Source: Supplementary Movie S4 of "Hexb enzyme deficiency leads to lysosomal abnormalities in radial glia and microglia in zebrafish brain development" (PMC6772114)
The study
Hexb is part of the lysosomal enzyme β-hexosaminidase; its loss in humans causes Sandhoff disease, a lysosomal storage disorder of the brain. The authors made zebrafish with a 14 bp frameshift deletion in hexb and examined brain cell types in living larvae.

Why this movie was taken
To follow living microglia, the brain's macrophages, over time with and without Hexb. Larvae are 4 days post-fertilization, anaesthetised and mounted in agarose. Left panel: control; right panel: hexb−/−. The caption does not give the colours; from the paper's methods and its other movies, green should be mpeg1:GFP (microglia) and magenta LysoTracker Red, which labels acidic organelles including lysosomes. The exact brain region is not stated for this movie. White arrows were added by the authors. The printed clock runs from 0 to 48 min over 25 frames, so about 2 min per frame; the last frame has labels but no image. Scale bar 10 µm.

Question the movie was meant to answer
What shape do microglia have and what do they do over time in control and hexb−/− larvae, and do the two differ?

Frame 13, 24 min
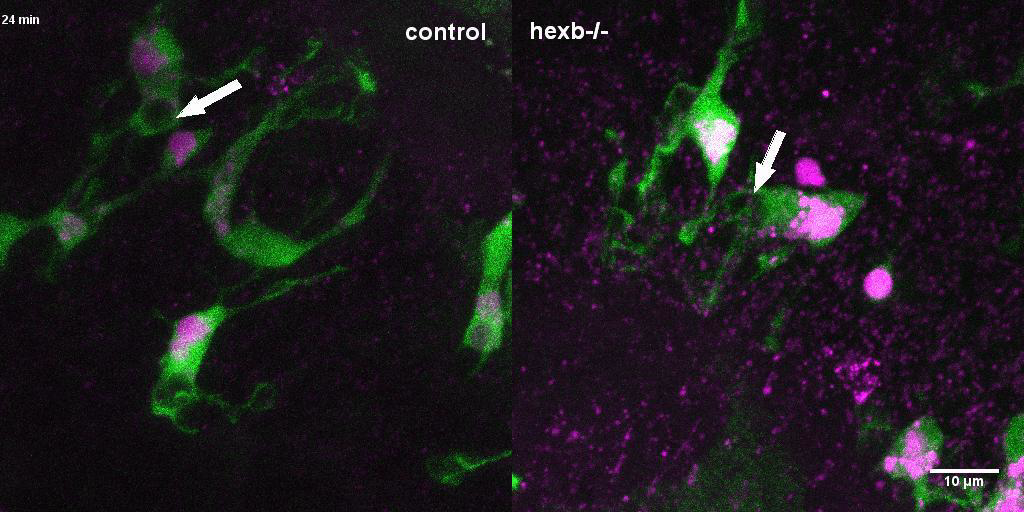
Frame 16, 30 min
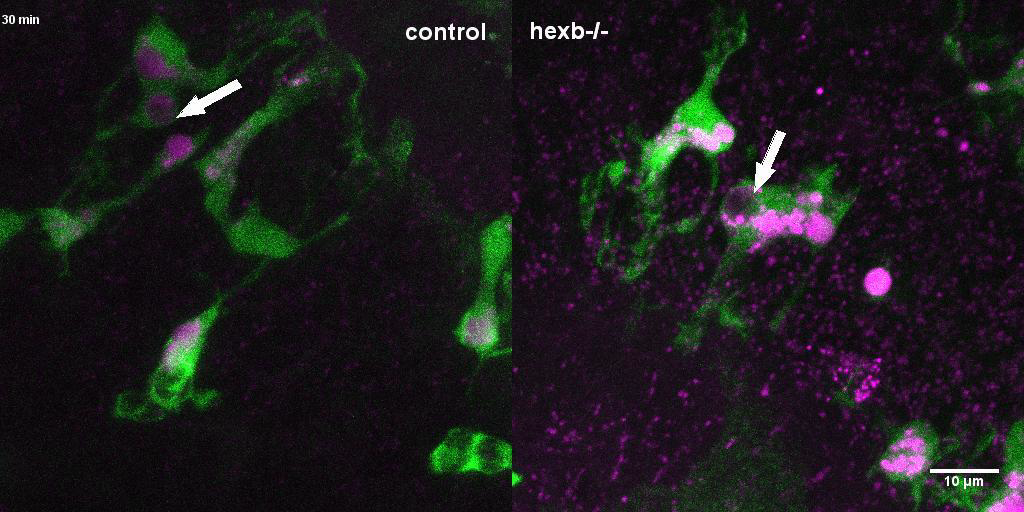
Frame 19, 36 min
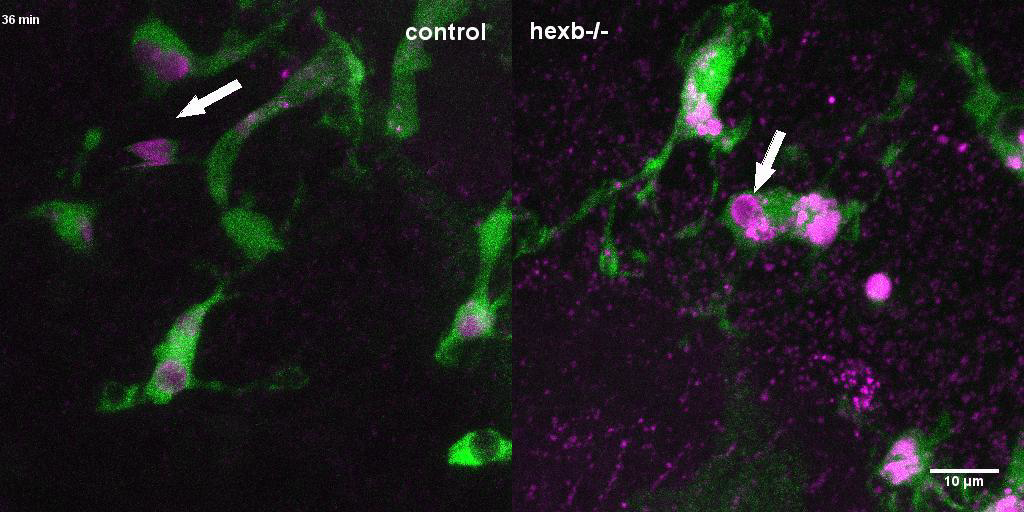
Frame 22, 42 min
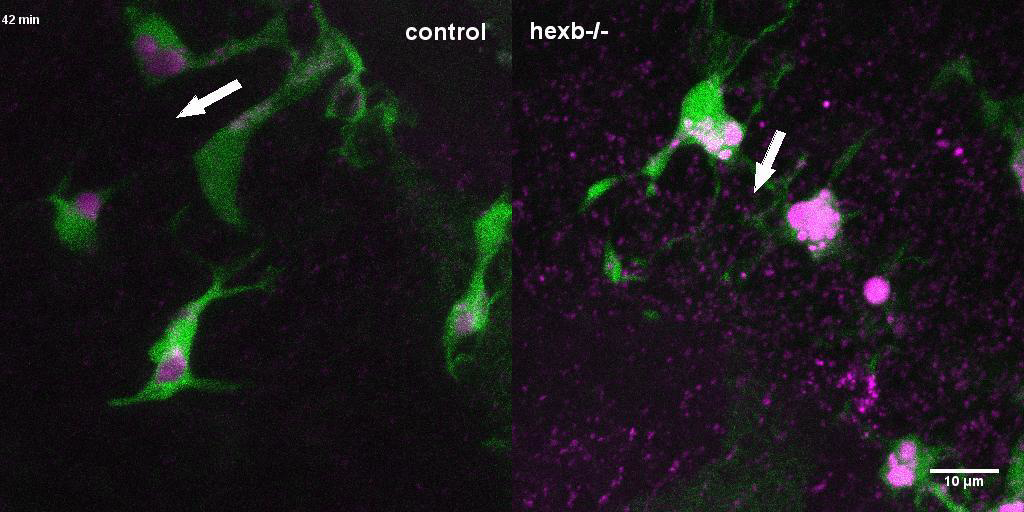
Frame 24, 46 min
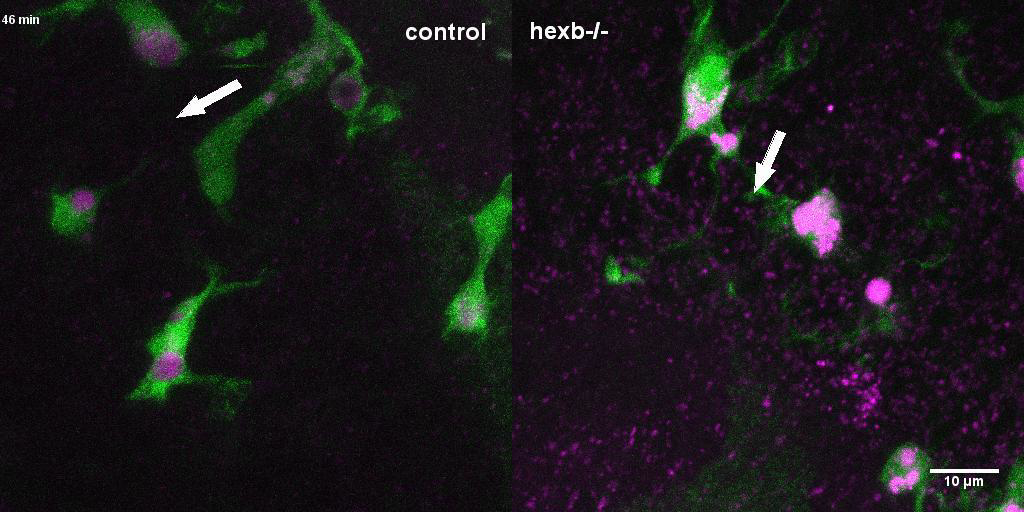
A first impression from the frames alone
In control cells the older acidic compartment fades as the new phagosome acidifies; in the mutant cell the old mass stays bright. Seen: the lowest control cell has a strong LysoTracker compartment in its upper soma until about 26-30 min. This becomes weak and diffuse from about 34 min while the new compartment below fills and stays stained. The right-edge control cell likewise goes from an older stained region plus a dark vacuole to one dominant new compartment. In the elongated mutant cell the new compartment fills while the old vesicle mass stays bright, and the two end up packed together. Inference: control cells may resolve or recycle an old phagolysosome as its lysosomal content moves to the next one, and loss of Hexb may block this turnover rather than uptake or acidification. The notes treat load as static and do not describe this exchange. The main alternative is that the older compartment rotates or sinks out of the focal plane.

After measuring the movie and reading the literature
Old compartment fades in one control microglial cell
In 1 of 3 normal zebrafish microglial cells examined, an older compartment stained by an acid-seeking dye dims while a newly swallowed one lights up; the comparison with the single mutant cell cannot be read, because its display is at the brightness ceiling and it takes in extra stained material.

The tests that would establish the claim, z-resolved signal, a lysosomal membrane marker and unsaturated mutant images, cannot be run on this movie, and the repeat test came out against it: a lasting fade is seen in 1 of 3 control cells.

Microglia in the larval brain swallow dying neurons in turn, and each new phagosome must be supplied with acid and enzymes. The first reader proposed that control cells empty an older compartment as the next acidifies, and that loss of Hexb blocks this.

In the lowest control cell the sighting is real. The older compartment falls from 152 to 28 display units between frames 13 and 24 while the new vacuole rises from 4 to 121 (kymograph). A neighbouring compartment keeps its signal to frame 18, so bleaching alone does not explain it; later frames lack such a reference. A weak, GFP-poor remnant stays at the old site, which favours shrinkage, but GFP does not refill the space, which favours movement in depth.

The order of events differs from the claim. Whole-cell signal falls from the first frame, and fastest at frames 13-17 (197k to 133k), before the new vacuole stains. Only at frames 18-21 is the sum nearly constant. That fits lysosome redistribution, but also sharing of a limited pool of dye, which was washed out before mounting.

In the right-edge control cell two stained bodies become one outline without loss; the merged body declines later, with no separate old compartment. In the arrowed control cell the older body dims as the new one brightens, then recovers within about six minutes.

Only one mutant cell was compared. The brightest part of its vesicle mass is at the display ceiling throughout, it receives a second, already stained body at frames 13-15, and its thresholded sum drops from 514k to 360k at frames 20-24, so 'stays bright' is not a measurement. Its new phagosome does stain progressively, 30 to 202. In Movie S1 older clusters appear to stay bright while new compartments fill, but the genotype is not stated.

The source paper plots static lysosome shape and suggests reduced fusion or flux. Recycling of phagolysosomes for later meals is established, and failed digestion in zebrafish microglia is known for another lysosomal gene.

Verdict: a genuine fade in one cell, cause untested, most simply phagolysosome maturation, dye or lysosome redistribution, or movement in depth. A Hexb-dependent block is not supported.

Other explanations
1) The compartment moves or turns in depth: 0.4. For: projection or plane of unstated depth; old body in the arrowed cell dims then recovers; total falls before filling; GFP does not refill the old site. Against: weak remnant stays visible. 2) Free dye re-equilibration: dye was washed out before mounting, so acidic compartments may share a finite pool without any lysosome transfer. For: near-constant sum f18-21. Against: earlier loss. Contributor, 0.3. 3) Bleaching alone: 0.05; excluded to f18 by one neighbour, no reference for f20-24. 4) Fusion or overlap: right-edge cell only, 0.75. 5) Real storage in the mutant keeps the mass bright: expected from the disease, unreadable here. 6) The mutant mass also fades but is hidden by clipping: not excluded; its sum falls f20-24. Causes can combine, so these do not sum to 1.

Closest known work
Nearest opened: PMC13125305 (passages): states that phagolysosomes are compacted and their membranes recycled for later phagocytosis; zebrafish microglia lacking cathepsin B acidify cargo more slowly. Same process, different enzyme. What is left as new here: only the coincidence in time of an old compartment fading and a new one filling, in one cell, cause untested. PMC6772114 (source, passages): clustered lysosomes in hexb-/- microglia and a suggested flux or fusion defect; static counts. PMC9674339 (passages): zebrafish microglia engulf one neuron at a time and phagosomes meet lysosomes in the soma after about 10 min; no old-to-new fading in the passages read. PMC8647916 (passages): rnaset2 zebrafish microglia engulf but do not digest. Not opened: PMC9813420 (abstract): phagolysosomes end by tubulovesicular breakdown into lysosomes; PMC4819607 (abstract): undigested lysosomal storage in zebrafish macrophages.

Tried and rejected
Bleaching as sole cause (reference only to about f18-20); GFP crosstalk; right-edge cell as a second case; arrowed cell as a repeat (recovers); mutant mass as a quantitative comparator (at ceiling; a check: sum falls f20-24). A measurement of an isolated mutant ball as a reference failed because the box missed it. Some boxes also clipped moving cells: the arrowed cell leaves its box at the top late in the movie, so its component sums were not used, and the fixed mutant box loses part of the mass at f16-19. S1 as a control: genotype unstated. Searches for phagosome-to-phagosome transfer found no direct precedent, weak evidence from titles and abstracts.

